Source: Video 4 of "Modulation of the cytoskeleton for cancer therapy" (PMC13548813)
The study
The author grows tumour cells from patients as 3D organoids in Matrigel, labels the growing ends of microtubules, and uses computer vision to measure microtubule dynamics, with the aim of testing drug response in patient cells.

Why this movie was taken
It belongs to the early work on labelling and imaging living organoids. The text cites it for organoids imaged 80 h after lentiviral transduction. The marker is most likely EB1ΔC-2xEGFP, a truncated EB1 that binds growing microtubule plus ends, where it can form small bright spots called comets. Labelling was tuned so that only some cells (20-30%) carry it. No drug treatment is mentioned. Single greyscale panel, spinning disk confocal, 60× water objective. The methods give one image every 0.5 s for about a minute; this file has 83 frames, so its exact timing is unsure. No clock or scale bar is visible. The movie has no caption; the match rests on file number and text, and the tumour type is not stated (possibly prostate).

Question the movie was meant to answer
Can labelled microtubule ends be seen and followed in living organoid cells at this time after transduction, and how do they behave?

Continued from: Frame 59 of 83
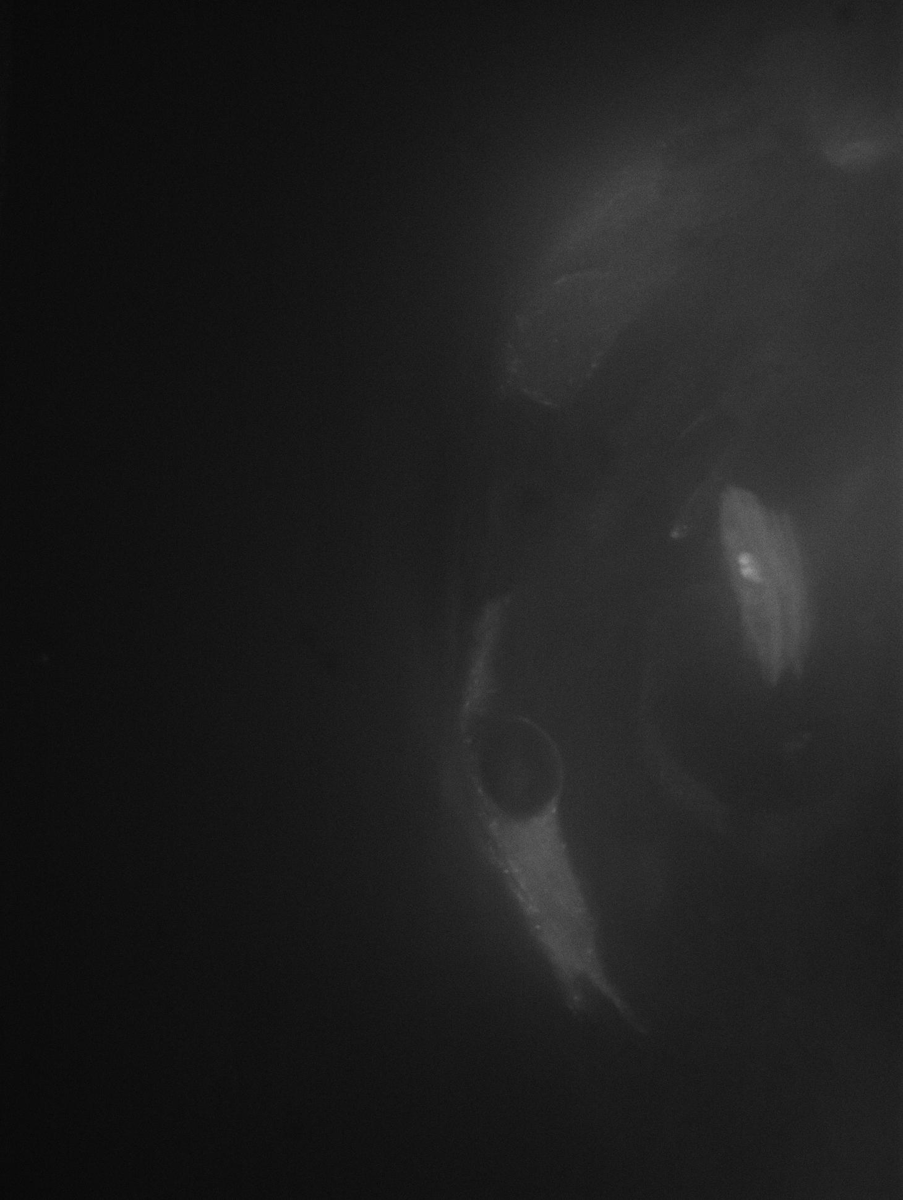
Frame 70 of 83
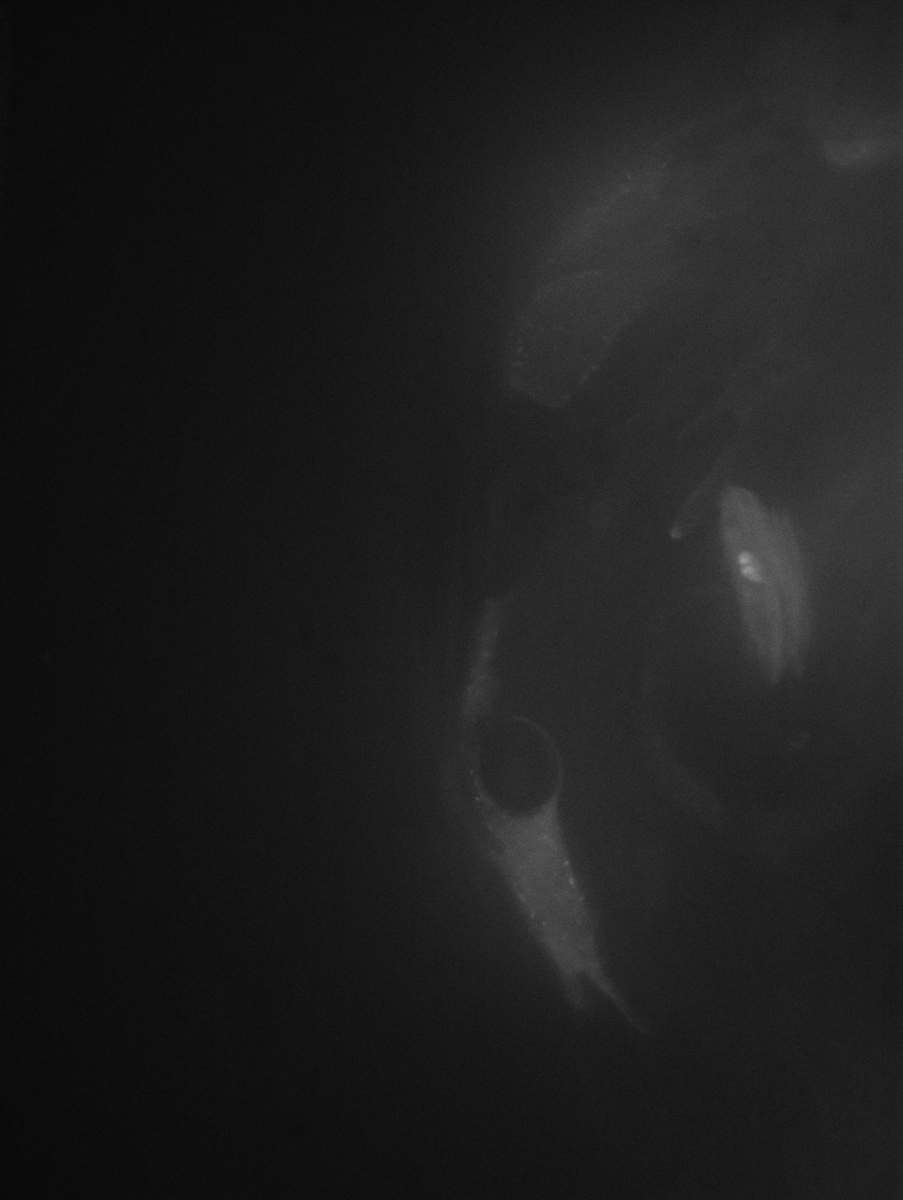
New microtubule growth starts on the elongated cell's inward-facing flank and can be watched directly. A bright comet appears there around frame 63 and advances along the edge toward the lower process. From about frame 67 a second one behind it moves the other way, toward the dark compartment, so the two draw apart along the same flank. Ends growing apart on one edge require microtubules of opposite polarity lying close together. Meanwhile the dots on the outward side thin out, and a comet runs down the thin lower process toward its tip. The cell's outline and dark compartment almost hold their place, so cell movement does not explain these shifts; a slight change in depth could still favour one side.

The dimmer cell's marginal dots keep changing position along both edges, with no lasting trend.

Deeper in the organoid, the streaked cell's bundles and paired bodies keep their arrangement. A bright point at the end of a thin curved structure beside that cell also stays put, so it is more likely an accumulation of marker than a freely advancing comet.

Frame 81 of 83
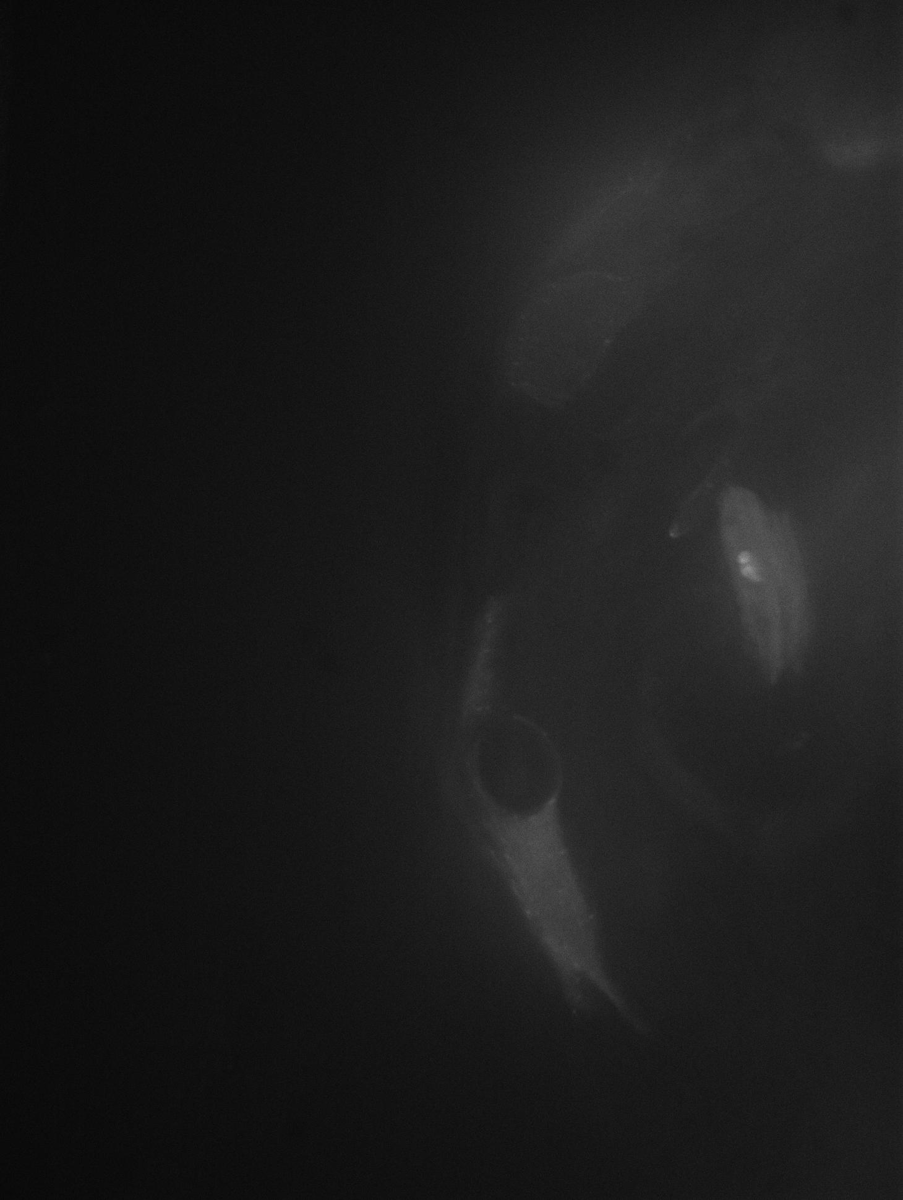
Microtubule growth cannot be read with confidence as having slowed here, although fewer moving plus ends are seen in the elongated cell. The pair of bright comets on its inward-facing flank fades out by about frame 75. Beside the dark compartment and in the lower body, the moving part of the signal then falls to less than half of its level at frames 65–70, even after allowing for bleaching. By frame 81 the marker there is mostly smooth, with a few dots left along the flanks. The dimmer cell loses less and keeps dots at its margin. Meanwhile, the thin curved structure beside the streaked cell stays clear, while no sharp object in the elongated cell's own plane can confirm focus. A change of depth, weaker signal and a real drop in growing ends in this one cell all remain possible.

The arc across the dimmer cell holds its position, so it is more likely a membrane or nuclear boundary than a row of growing ends. The end point also stays fixed, which again fits accumulated marker. The streaked cell's bundles and paired bodies are unchanged, and no cell retracts, so a general collapse of the microtubule array is unlikely.

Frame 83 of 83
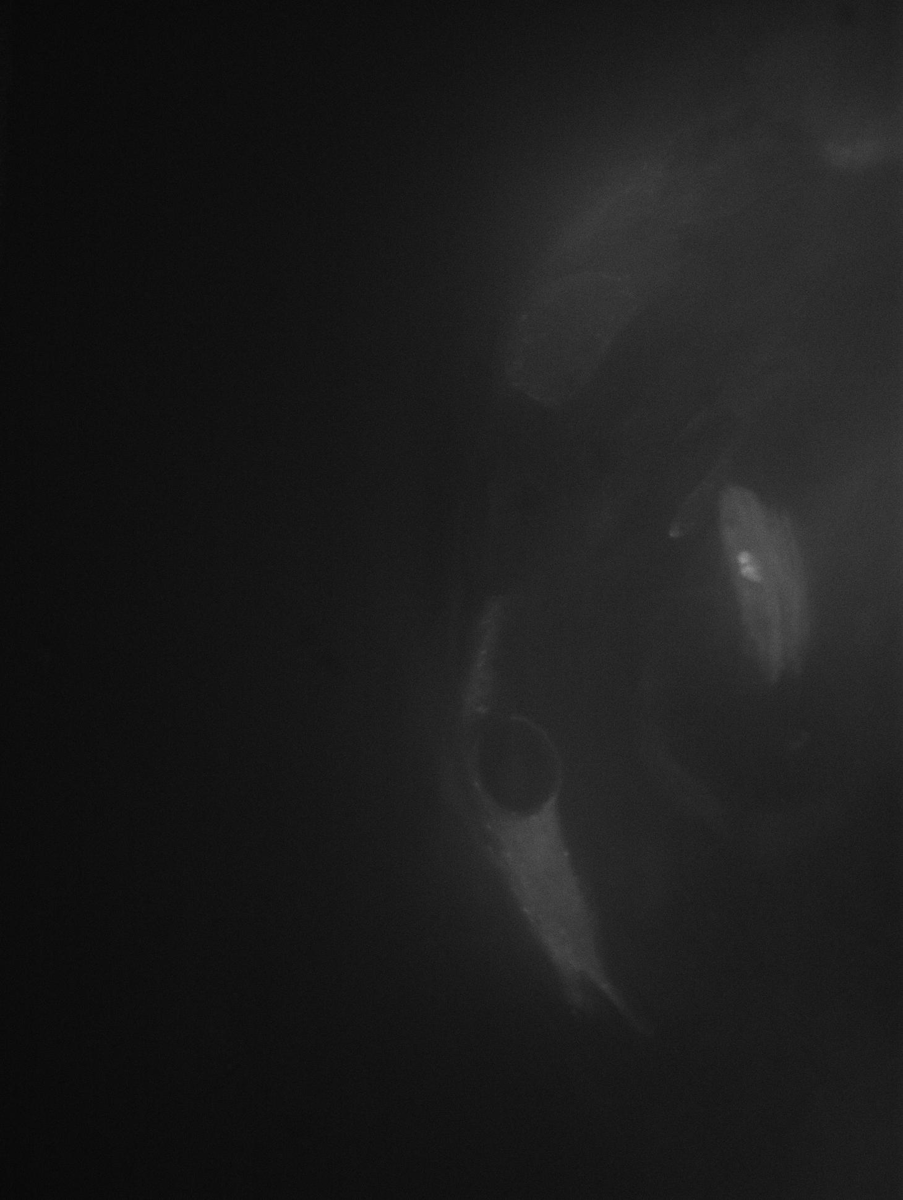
The cells do not visibly change state over these last images, so the movie ends with the microtubule arrays apparently intact. In the elongated cell a few faint dots still line both flanks of the lower body and the upper process, consistent with some continuing microtubule growth. The thin labelled rim around its dark compartment persists, fitting a narrow layer of cytoplasm around a nucleus or vacuole. The dimmer cell keeps sparse dots and its arc. The streaked cell keeps its bundles and paired bodies.

Overall, about 80 h after transduction the marker reveals growing microtubule ends in living organoid cells: in both edge cells, dots could be followed over several images travelling along flanks, rim and processes. Direction can be read, and speed can be expressed per image, but a speed in µm/s needs the missing scale and timing. Full lifetimes remain uncertain, because focal shifts, bleaching to about half the starting brightness and ends leaving the plane cut tracks short. In the streaked cell, probably through excess marker, no moving end was found.

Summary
Microtubules grow at their plus ends, where EB1 binds the new lattice and dissociates as it ages, so a marked growing end should appear as a short-lived comet. About 80 h after transduction, some cells of this tumour organoid carry the marker. At the planned 0.5 s per image the movie would last about 41 s, but its timing is unconfirmed.

Fine puncta in an elongated edge cell and a dimmer neighbour travel along the cells for several images at a time. From frame 1 two comets advance along the elongated cell's inward flank toward its lower process; others move both ways on its outward flank. Two comets converge on the rim of its dark compartment between frames 34 and 54, and two draw apart on the inward flank around frames 67–72. A focus slip hides all puncta at frame 15 only, and a slower change of depth follows at about frames 54–60. A deeper, brighter cell keeps its streaked bundles throughout. By frame 83 bleaching has halved the signal, but no cell has retracted or rounded up.

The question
The movie largely answers yes. Labelled ends can be seen and followed in living organoid cells: well over a hundred short, directed paths can be traced in the two edge cells, far more than the same images give in scrambled order. A typical followed end advances about 2% of the dark compartment's diameter per image. If that compartment is a nucleus about 10 µm across and the interval is 0.5 s, this is roughly 0.4 µm/s, within the range in HT-1080 cells, 0.33 ± 0.17 µm/s (PMC8606533). Ends run mainly lengthwise in the elongated cell, more often toward the lower process than away from it in the lower body, and along the margins in the dimmer cell.

The true speed is not settled, because no scale or clock is shown and slow ends are harder to follow. Full lifetimes are unknown, since focus, depth and bleaching cut paths short, and a few puncta could be vesicles. Moving ends become fewer in the elongated cell after about frame 72; a real slowing cannot be separated from a change of depth. The streaked cell shows no moving ends, probably because too much marker coats its lattice.

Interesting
Comets move in opposite directions along the same flank and the same rim of the elongated cell. This implies microtubules of mixed polarity, as expected where many do not start from one central organiser, though overlapping layers within the depth of focus could contribute. Imaging comets in 3D together with a centrosome and a Golgi marker would show where the microtubules begin.

The streaked cell keeps its bundles, and a bright two-lobed body in it becomes sharply resolved by frame 59 as the focus changes. The bundles could be stable microtubules or an effect of excess marker; the lobes could be centrosomes, aggregates or vesicles. In another organoid of the same study a bright spot sits at the centre of a radiating array, which is not seen around these lobes and weakens the centrosome reading. Staining for acetylated tubulin and pericentrin, and comparing cells across expression levels, would help.

The elongated cell's round, marker-poor compartment fills its width, leaving only a thin labelled rim along which comets travel, so microtubules wrap it closely. Its paler inner body fades to a trace by frame 70, partly through focal change. A nucleus is likely, but a large vacuole giving a signet-ring-like shape is possible. A live DNA dye with a membrane or lysosomal dye would decide.

